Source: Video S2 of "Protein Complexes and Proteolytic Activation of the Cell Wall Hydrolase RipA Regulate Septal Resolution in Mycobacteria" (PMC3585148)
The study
RipA is a peptidoglycan hydrolase, an enzyme that cuts cell wall crosslinks. The authors deplete it, overexpress it or express altered versions in Mycobacterium smegmatis and M. tuberculosis, and examine growth, shape and survival to learn how its activity is controlled.

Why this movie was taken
It follows live M. smegmatis overexpressing RipA C408A, with the catalytic cysteine replaced by alanine, from an anhydrotetracycline (aTc)-inducible plasmid; the normal ripA gene is still present. Cells grow on a 7H9 agar pad containing aTc at 37°C. A companion movie shows wild-type RipA overexpression. Single greyscale panel: GFP fluorescence. GFP is a free cytosolic transcriptional reporter cloned downstream of the mutant gene, not fused to it; it marks induced cells and fills their interior. Widefield, 100x objective, one frame every 10 min. The methods say up to 18 h, but 124 frames would be about 20 h, so total duration is unsure. No clock or scale bar is visible.

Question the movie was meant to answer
How do growth, division, shape and integrity of the cells behave over time when inactive RipA is overexpressed?

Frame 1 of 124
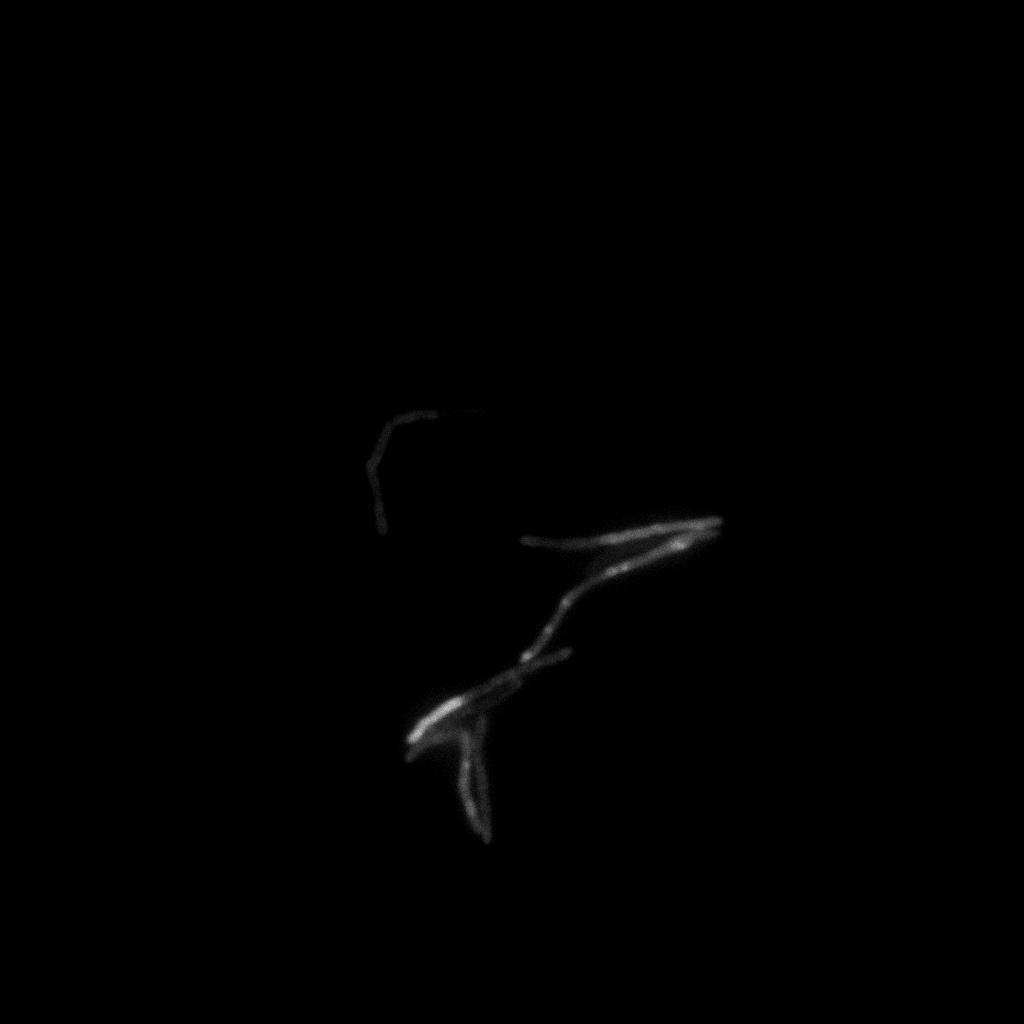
These mycobacteria grow by inserting new wall at their poles and divide by building a septum, which hydrolases must then cut so that the daughters can separate. RipA is one of those hydrolases, an endopeptidase that cleaves the peptide stems of peptidoglycan. Too little activity is known to leave cells chained, while unrestrained activity could weaken a wall that holds back turgor. Here the cells make extra RipA without its catalytic cysteine, on top of their normal RipA. The test is whether harm from excess RipA requires cutting, or whether the inactive protein also interferes, perhaps by occupying substrate or partners.

At the start, the cells are intact, slender rods, some joined or touching end to end in bent chains and sharp V shapes, as expected from the snapping separation of mycobacterial daughters. GFP shows that induction is already under way but uneven. One strongly expressing compartment meets a dim neighbour at an abrupt boundary; since free GFP would diffuse through shared cytoplasm, a completed septum probably divides them, though they could simply be abutting cells. Small bright spots along one chain may be cell overlaps or clumped GFP; they do not map RipA. No cell is visibly swollen, but growth and lysis cannot be judged from one frame.

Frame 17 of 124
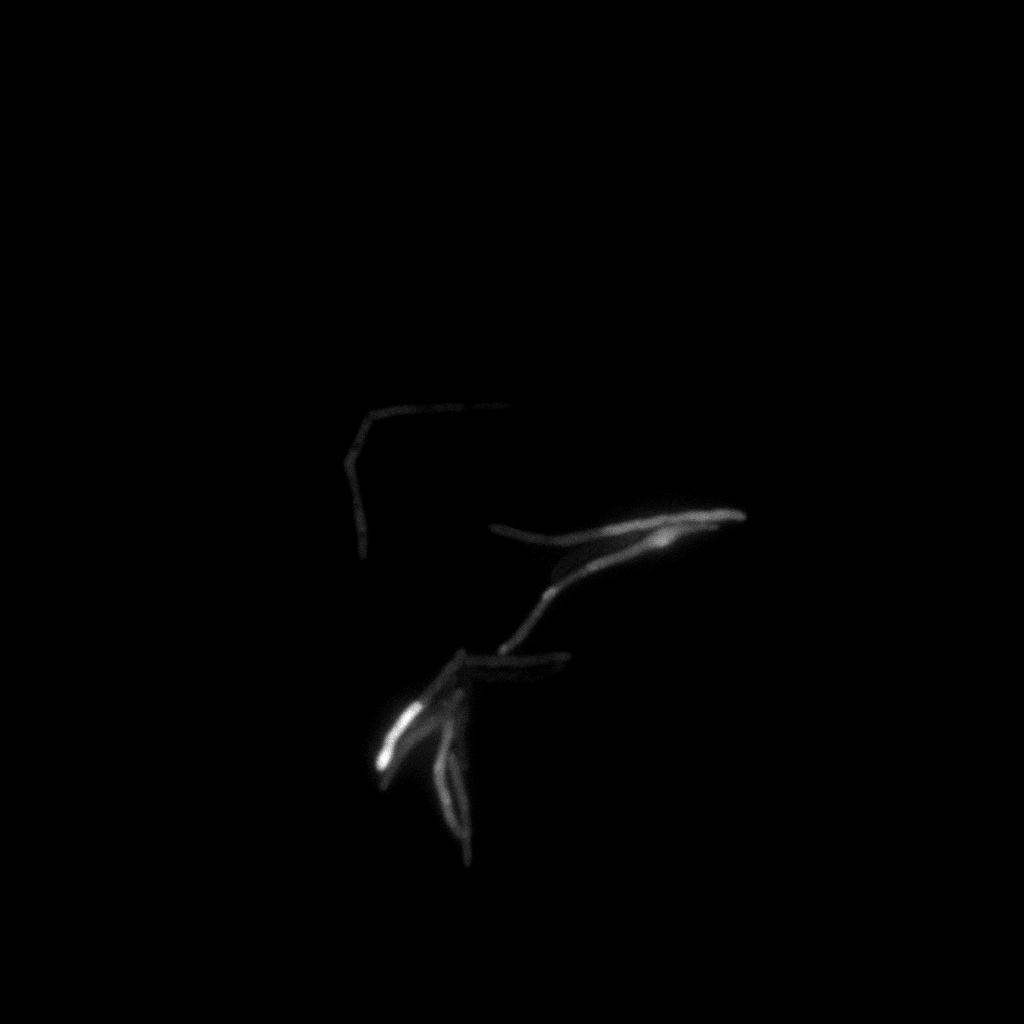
The cells keep growing and can still separate, so about 2 h 40 min of further induction has not stopped either process. Within a single 10 min step, the dim stretch beyond the brightest cell folds from nearly straight into a sharp V. This fits the snapping of mycobacterial daughters, in which the outer wall over a finished septum tears on one side and the other acts as a hinge; in M. smegmatis the break itself takes about 10 ms (PMC4999543), so it always falls between frames here. Native RipA and other hydrolases probably still trim enough septal wall, though mechanical stress alone can also drive the break. By the end, a short tip projects past the hinge, perhaps a new pole starting to extend.

The outer arms of the isolated chain lengthen by roughly 40% while its middle segment barely changes, consistent with polar growth.

The brightest cell accumulates more GFP and elongates by nearly a fifth, about half as much as those dimmer arms. Its boundary with the dim neighbour persists, strengthening the case for separate cytoplasms. No cell balloons or abruptly loses GFP, so there is no sign of lysis.

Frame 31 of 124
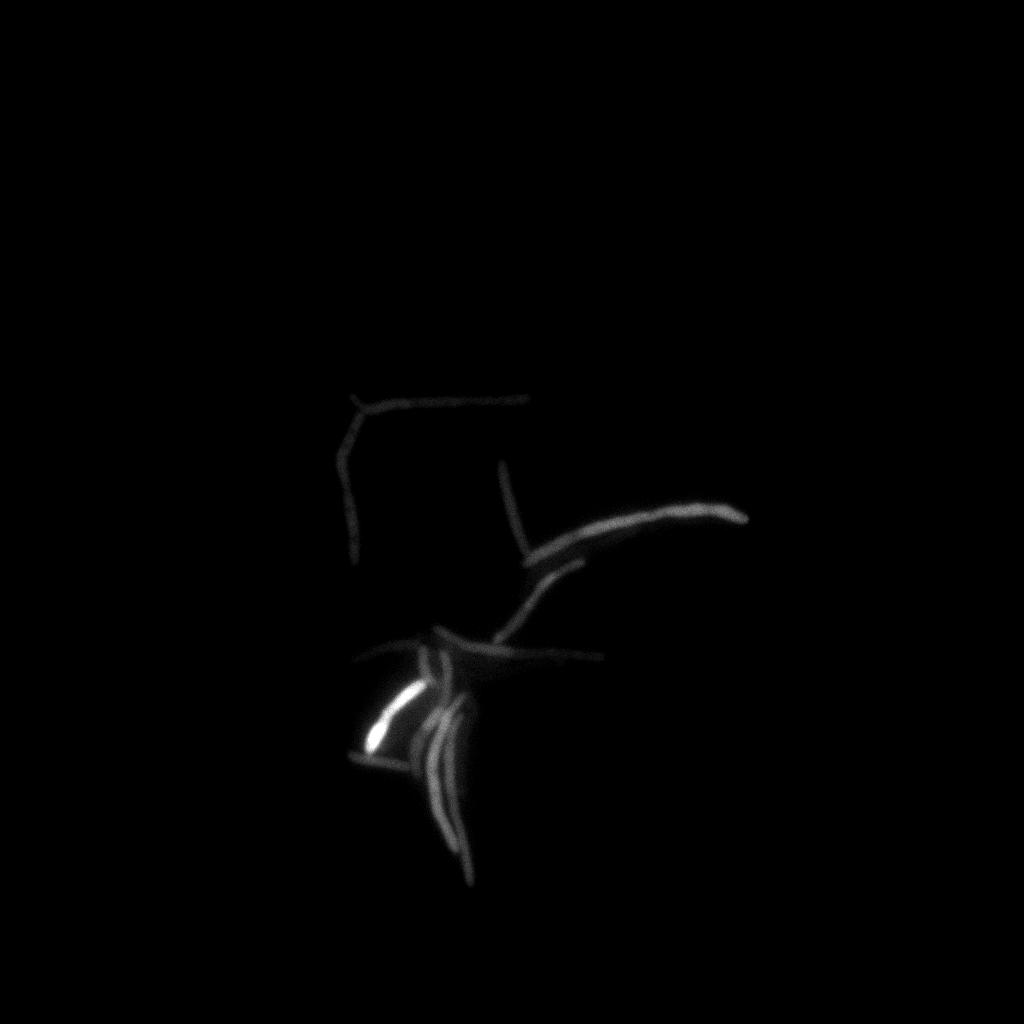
The cells are completing division repeatedly, so extra inactive RipA has not blocked daughter separation. At least four abrupt folds occur, each within one 10 min step. The dim neighbour first pivots away from the brightest cell at their sharp GFP boundary, confirming that a septum divided them. The long upper chain and the dim cell beneath the brightest one then fold into Vs, and finally the dim neighbour itself snaps. Native RipA and other hydrolases probably still thin the septal wall enough for stress to break it.

One cell probably loses its integrity. The segment lying below the long upper cell, with its bright patch, disappears in the step after the long chain snaps. About 40% of the GFP signal in that part of the colony goes with it, and the long upper cell does not brighten, so the segment did not simply fold alongside. Leakage through a breached membrane fits best, though a jump far out of focus is possible; the adjoining stub keeps its GFP, as expected across a septum.

New poles also grow: in the isolated chain, a short tip extends past the upper bend. The brightest cell lengthens by about a fifth and shows a waist above a fuller end, perhaps an early division site or local widening.

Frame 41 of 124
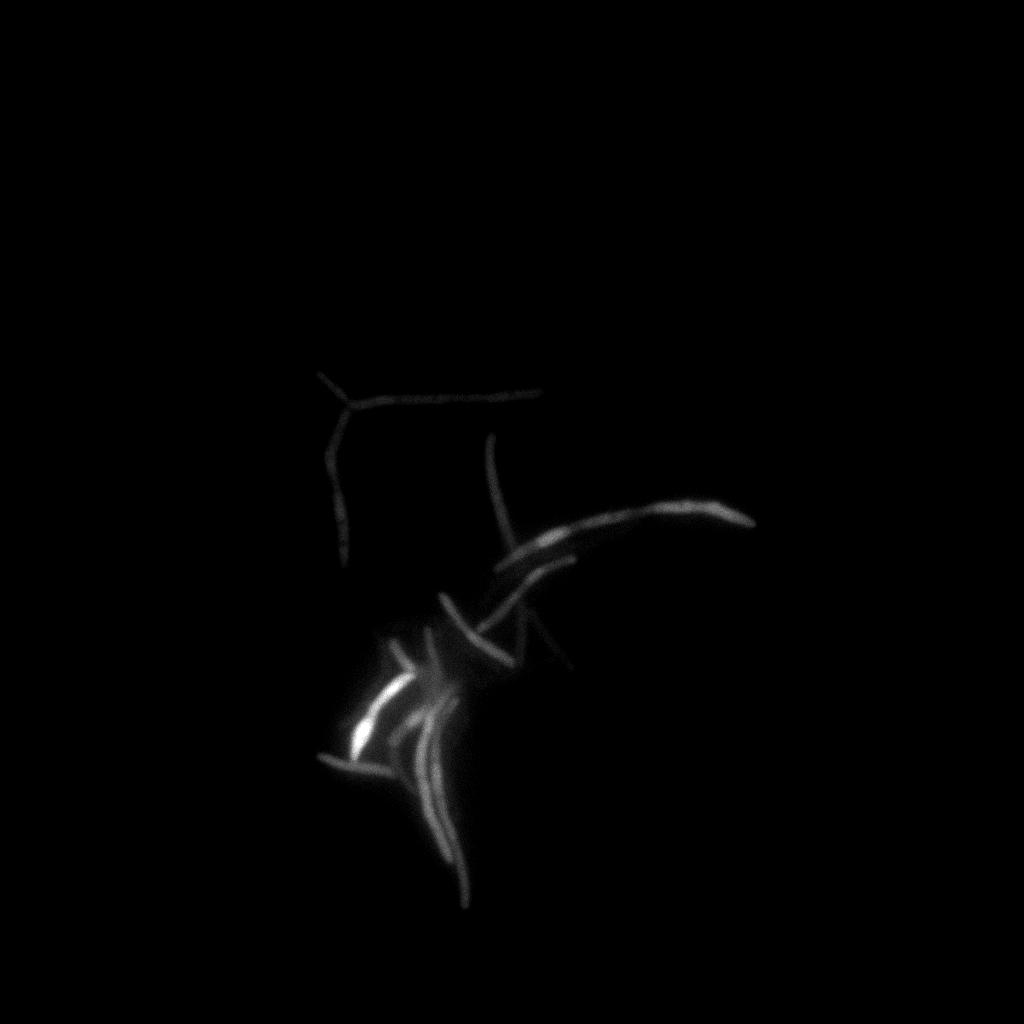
The cells still finish septa and separate, but another compartment now loses cytosolic GFP. In the last 10 min step, the middle stretch of the long upper cell falls to about half its brightness, while the patch on one side and the outer end on the other keep theirs. Such a sudden drop with sharp limits suggests one compartment leaking between finished septa; tilt or defocus of just that stretch is less likely.

In the chain below the long upper cell, the dim stretch folds within 20 min both at its junction with its brighter neighbour and at a point along its own length. Two finished divisions thus gave way nearly together, perhaps because one break shifted stress onto the other. Late in the interval, a cell in the lower cluster also folds sharply.

In the isolated chain, the tip beyond the upper bend lengthens two- to threefold while the lower arm barely changes, strengthening the case for a new growing pole. The brightest cell lengthens by about a sixth, with its swelling now set back from a tapered tip. Because free GFP follows cytoplasmic volume, this points to local widening of the wall. That cell keeps its GFP, so deformation and leakage do not coincide here.

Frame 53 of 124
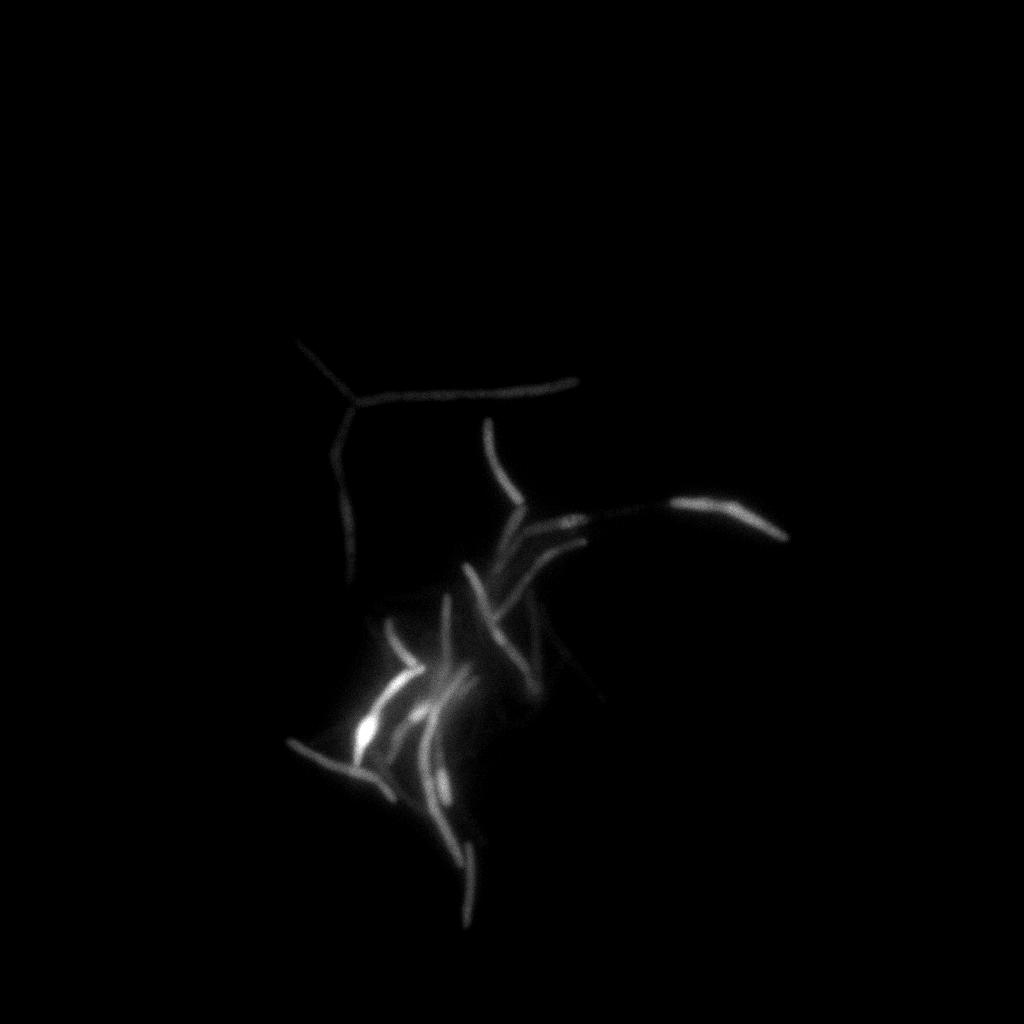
Most cells still grow and separate, but GFP loss spreads along the long upper cell and reaches a second site. The already dim middle stretch fades over a further 50-70 min to a faint thread. The neighbouring bright patch first brightens by roughly half, then loses about half its signal within one 10 min step. The outer end stays bright up to a sharp edge, so a completed septum probably protects it. In the lower pair of cells, a segment between a bright patch and the chain's tail vanishes over about 20 min. Successive leakage of separately sealed compartments fits best; slow fading of the thread also fits continued cytoplasmic shrinkage, and displacement could contribute in the lower pair.

The brightest cell lengthens by about a sixth, its free end pushing past the hinge, while its bulge sharpens beside a narrow tip. It therefore still grows, but part of its wall is widening. Meanwhile the brightening uppermost cell snaps into a V, and the isolated chain's new tip nearly doubles in length. Harm is therefore patchy, and its cause remains unclear.

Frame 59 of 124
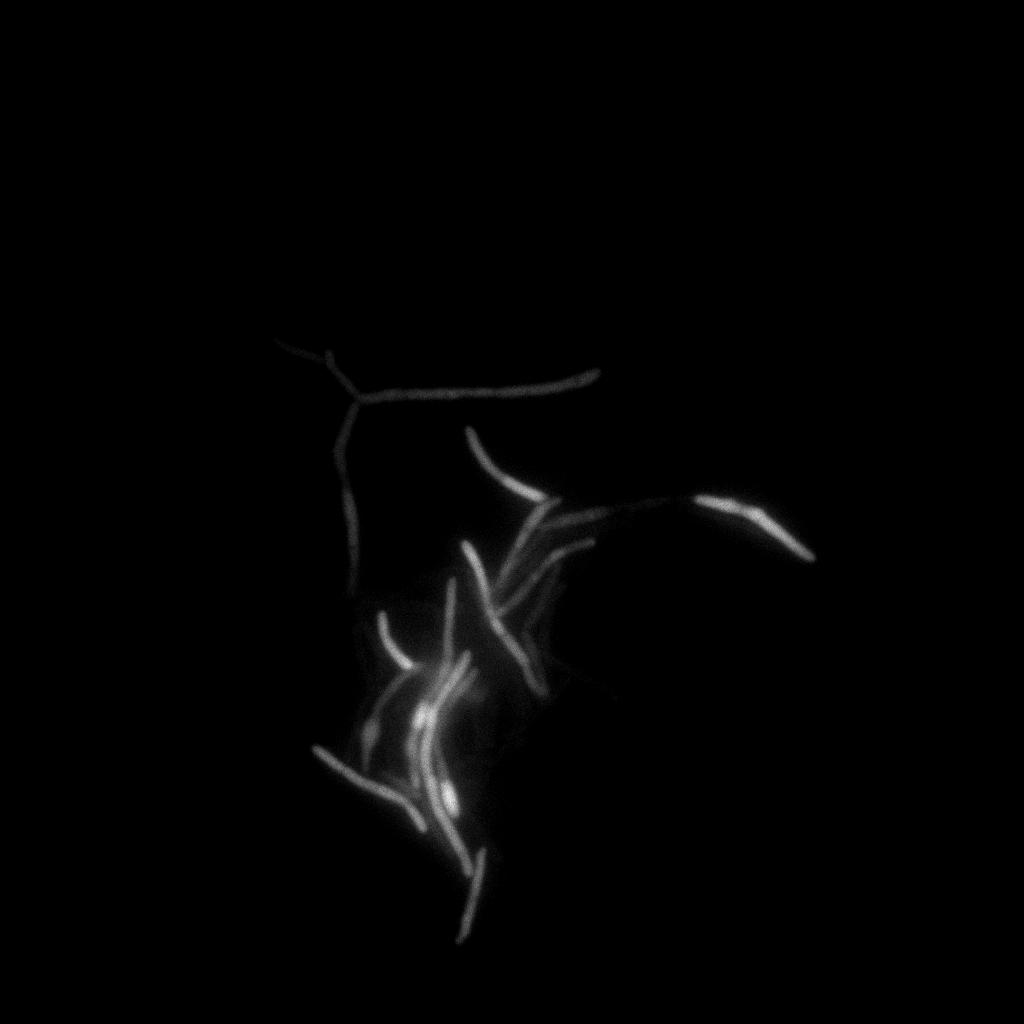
The brightest, bulging cell now loses its integrity. After holding its GFP for about 40 min, it dims along its whole length within a single 10 min step and fades to a faint outline by the next. Its sister across the hinge stays bright, so their septum had sealed off separate cytoplasms. Bleaching or defocus would hardly spare that neighbour, making leakage through a breached membrane the best explanation. The outline and bulge persist, so the wall did not burst wholesale. A locally weakened wall probably let the membrane fail, but the breach site is not visible. Inactive RipA could disturb wall enzymes or their partners; expression burden is another possibility.

Others still grow. The isolated chain's extended tip folds at a new hinge, showing that it had divided, and the uppermost V's outer arm lengthens by roughly a quarter. The long upper cell's bright end elongates slightly while the compartment behind it stays dim, supporting the septum there.

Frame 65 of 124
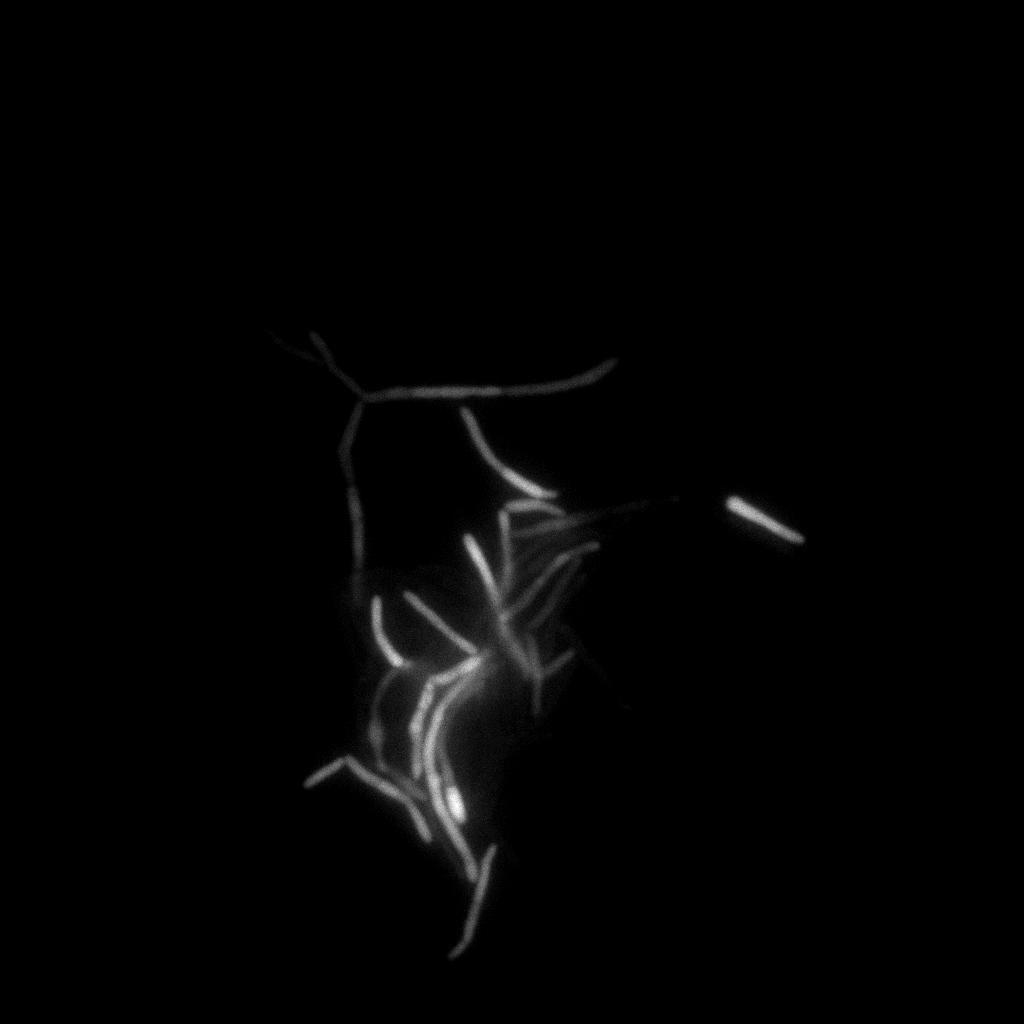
Loss of integrity now strikes part of the long upper cell's bright end. Its inner half holds its GFP for about 50 min, then disappears within one 10 min step, while the outer half stays bright and shifts back toward the vacated space. That end was therefore probably two cells separated by a septum near the bend, with one lysing and the other sealed. A violent snap out of focus is less likely but possible. In the lower cluster, a short, swollen-looking bright compartment intensifies, then drops abruptly to its neighbours' level. Partial leakage fits, as does loss of an overlapping or tilted cell.

Separation continues: at least three cells or chains fold sharply, two near the middle of the colony and one at its lower edge. The isolated chain's free tips extend, and its long arm acquires a GFP step, suggesting a new septum. The previously lysed cell's faint outline still keeps its bulge. Lysis thus remains confined to a few strong expressers, perhaps reflecting mutant RipA dose or expression burden.

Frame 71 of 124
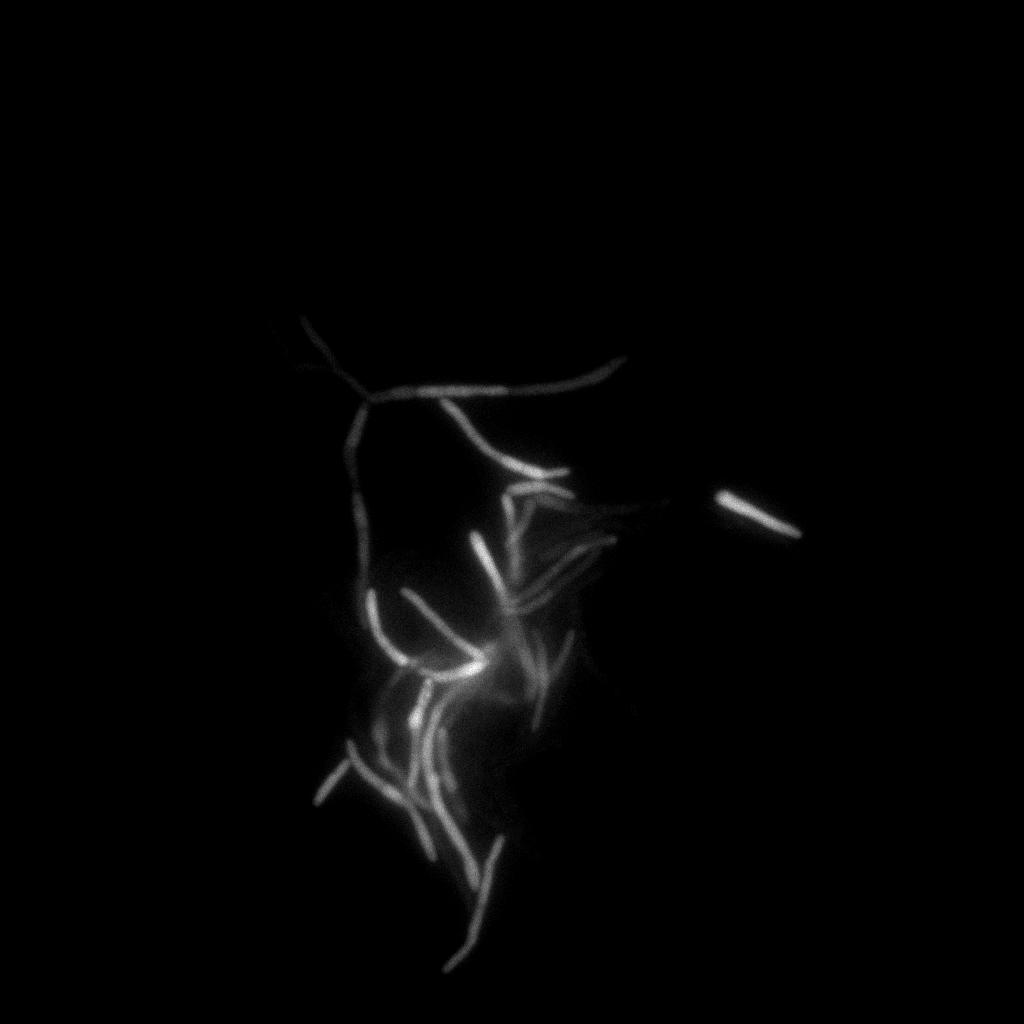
Another strong expresser loses its integrity while most of the population grows. The short, swollen-looking compartment at the end of a dim chain in the lower cluster holds intense GFP for about 40 min. It then falls to a faint outline within one 10 min step, while the adjoining segment keeps its signal. A sealed septum and sudden leakage fit best, though a snap out of focus is possible. This compartment lies on the far side of the cluster from the beaded cell that dimmed earlier, so separate cells are failing independently.

Septal breakage continues too: a dim cell below the small upper V folds sharply within 10 min, and the lower-left pair closes its angle at an existing hinge. One partner then projects beyond that hinge. In the middle, a bright cell likewise outgrows its hinge and curves, consistent with new-pole extension. The surviving isolated bright cell lengthens by about a tenth, keeping a broader inner end. Extra inactive RipA thus permits growth and separation alongside sporadic lysis; whether it causes that lysis remains unclear without a control.

